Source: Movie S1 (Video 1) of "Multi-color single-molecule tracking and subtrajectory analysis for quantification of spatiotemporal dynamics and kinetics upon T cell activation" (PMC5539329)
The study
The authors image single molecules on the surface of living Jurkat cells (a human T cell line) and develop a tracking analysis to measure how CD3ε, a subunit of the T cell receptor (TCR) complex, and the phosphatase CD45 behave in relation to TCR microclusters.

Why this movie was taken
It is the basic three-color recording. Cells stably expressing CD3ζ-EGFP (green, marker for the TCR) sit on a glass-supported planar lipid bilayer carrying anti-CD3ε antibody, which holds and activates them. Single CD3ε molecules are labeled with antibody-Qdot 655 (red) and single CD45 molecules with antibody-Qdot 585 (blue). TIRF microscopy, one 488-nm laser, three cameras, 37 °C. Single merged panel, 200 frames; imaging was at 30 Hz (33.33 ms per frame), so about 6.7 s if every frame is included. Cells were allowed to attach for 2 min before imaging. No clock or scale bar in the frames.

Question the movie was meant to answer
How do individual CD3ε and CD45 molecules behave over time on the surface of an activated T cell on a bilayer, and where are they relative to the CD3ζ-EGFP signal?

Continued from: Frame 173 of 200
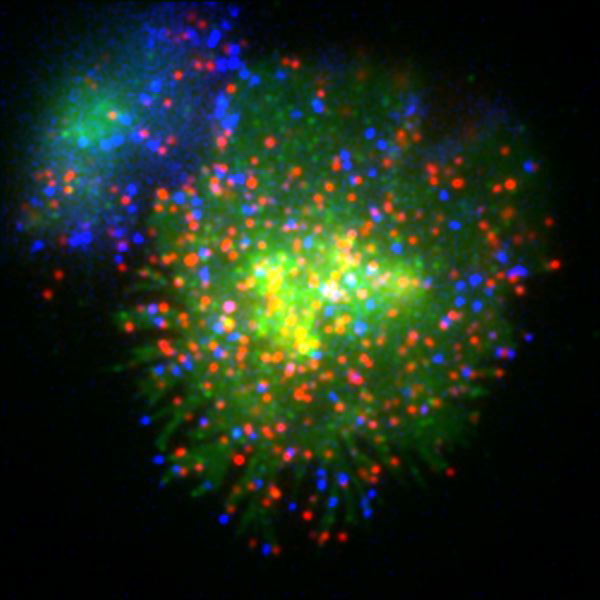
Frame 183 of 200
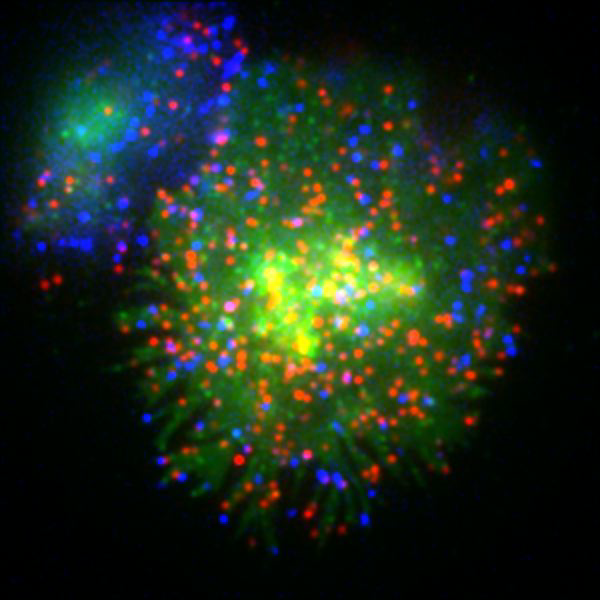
CD45 leaves the crowd at the cell border while a receptor there stays put. The dense CD45 line holds for about 0.2 s, then thins into separate signals, so the longer confinement I inferred last time was also leaky. At its lower end, CD45 comes to overlap the nearly stationary CD3ε and stays through the last 0.1 s. A freer phosphatase slowed beside an anchored receptor would explain this, though stacked membranes or blinking could too.

Above the CD3ζ patch, CD3ε molecules line up into a short diagonal row midway through and end as a compact group. This looks like local crowding, though the still CD3ζ image cannot exclude microcluster assembly.

Within the patch, the CD45 of the bright central overlap weakens within about 0.1 s and only flickers back afterwards, while the CD3ε there stays bright. CD45 is probably leaving or blinking beside held receptors. The fixed pair beside the patch holds.

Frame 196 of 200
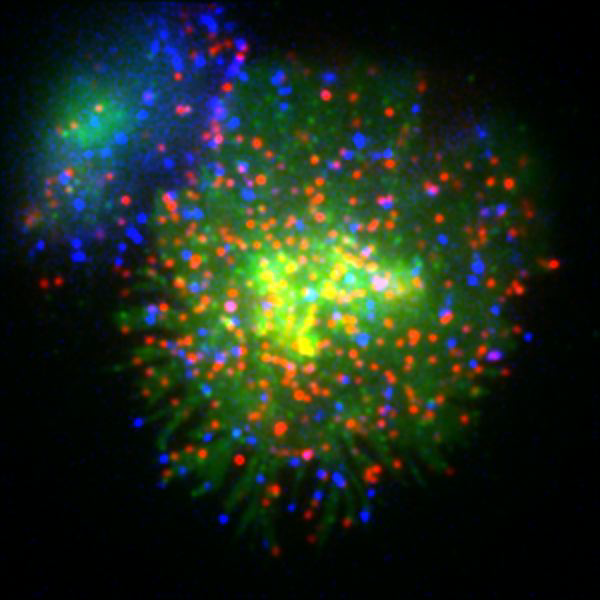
CD45 is again moving into and out of receptor-rich membrane over this roughly 0.43 s. On the patch's far lobe, CD3ε and CD45 regain a bright overlap in the last 0.2 s, whereas the long-lived central overlap has lost its CD45 early on and keeps only CD3ε. Overlap is therefore shifting within the patch, with no patch-wide exclusion; blinking could contribute to both changes.

At the cell border, the CD45 that overlapped CD3ε blurs and separates within about 0.15 s, then both proteins form a mixed chain by the end. The same membrane edge probably slows successive molecules. On the main cell's nearby shoulder, CD45 overlaps a compact CD3ε group for about 0.2 s and then moves to its edge while the receptors remain, again a brief visit.

The CD45 row at the neighbour's lower edge breaks up early. The fixed pair beside the patch and CD45 at the lower process tips stay put, so restrained and mobile molecules still coexist.

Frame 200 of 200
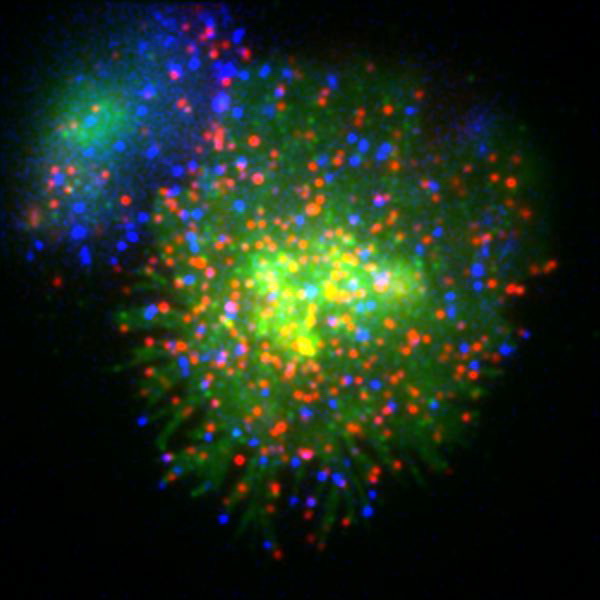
CD3ε and CD45 sort into neighbouring positions at the cell border in this last 0.13 s. The mixed chain there resolves within about 0.07 s into a compact CD45 signal above and a short, elongated CD3ε signal below, with much less overlap. Both stay beside the same membrane edge, so this is probably local rearrangement rather than sorting by signalling. On the main cell's nearby shoulder, the compact CD3ε group loosens into separate spots, so it too was a passing crowd.

On the patch, the far-lobe overlap persists as its CD3ε weakens, another CD45 molecule stays put over receptor-rich membrane, and the fixed pair beside it remains.

Across the roughly 6.7 s, individual molecules ranged from nearly immobile to freely shifting. CD3ε was the more restrained protein: after 1 s about a third of its pattern was still in place over the patch and the lower contact, but only about an eighth in the upper contact, and CD45 kept less than CD3ε in each of these areas. CD45 was never fully excluded from CD3ζ-rich membrane, but this movie cannot show whether those encounters led to dephosphorylation, and its still CD3ζ image cannot show how microclusters moved.

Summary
In T cells generally, engaged receptors gather into microclusters and move toward the contact centre, while CD45 both keeps Lck active and removes phosphates from receptor tails. This cell had already spread and concentrated CD3ζ centrally before recording. CD3ζ is shown as one still image throughout, a map of receptor-rich membrane, so the movie reports only how single CD3ε and CD45 molecules move over about 6.7 s, assuming every frame is included.

CD3ε was the more restrained protein. From one frame to the next its pattern changed less than that of CD45 (correlation 0.87 against 0.63), and after 1 s about a third of it was still in place over the patch and lower contact, but only about an eighth in the upper contact and toward the far side. CD45 kept about half as much as CD3ε or less. At least 40 CD3ε sites but only about ten strong CD45 sites stayed fixed through most of the movie. CD3ε groups mostly loosened within 0.1–0.6 s. A central CD3ε–CD45 overlap formed at about 3.2 s and came and went until about 6.1 s. Probably, antibody on the bilayer and cortical actin hold many receptors while CD45 diffuses past, producing brief, repeated encounters.

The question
The movie answers this partly. Both proteins include nearly immobile and mobile molecules, CD3ε more of the former. CD3ε signals were about 1.6–1.8 times denser over the CD3ζ patch than elsewhere and also lie out to the edge; CD45 was 1.0–1.3 times as dense there for its clearer signals, so it is not excluded at this resolution. Elsewhere, CD45 can stay associated with TCR clusters at early times when cells meet elongated anti-CD3 ligands (PMC5900011). CD45 coincided with CD3ε about 1.6–3 times as often as displaced positions predict, outside the patch as well as over it. That excess is smaller for the brightest CD45 signals, so bleed-through or aggregated labels may supply part of it. One coincident pair beside the patch stayed fixed with both labels lit in every frame; other fixed CD45 signals had no lasting CD3ε partner, which argues against general bleed-through. Restrained receptors visited by freer CD45 are suggested in frames 40–57 and 162–173. Blinking and dense labels prevent secure identity by eye. Diffusion rates and dwell times need tracking, and resting cells would be needed to attribute behaviour to activation. How microclusters themselves move needs CD3ζ recorded in time.

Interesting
1. Receptor mobility differs across one contact: CD3ε is held over the patch and the lower, process-bearing half, yet shifts freely in the upper lobe. CD45 is also retained at the bases of the lower processes, where one molecule is lit in about 90% of frames with no CD3ε beside it. Tighter adhesion or more engaged antibody below could explain the first, process geometry or actin the second. The difference is fairly certain, the cause is not. Test with a membrane-height measurement, an actin marker and actin disruption.

2. CD45 crowds in particular places. At the border between the cells it gathers repeatedly, holding a dense line for about 0.5 s around frames 162–179. Toward the far side of the main cell, its signal roughly doubles between about 2.7 and 4.7 s, then returns to its starting level by the end, while its members keep rearranging. Folded membrane or cortical actin could slow it, or closer membrane could simply show more labels to TIRF. I am confident of the crowding, not of trapping. Add a membrane-height measurement and a lipid-anchored control protein.

3. A CD3ε signal just beyond the main cell's side facing away from the neighbour glides steadily outward from about 1.5 to 2.4 s, goes dark, reappears at the same place by about 3.2 s, and ends slightly closer in after a second dark period. It might ride a thin process that extends and retracts, although label exchange is possible. Confidence is low. Track it with membrane and actin markers.

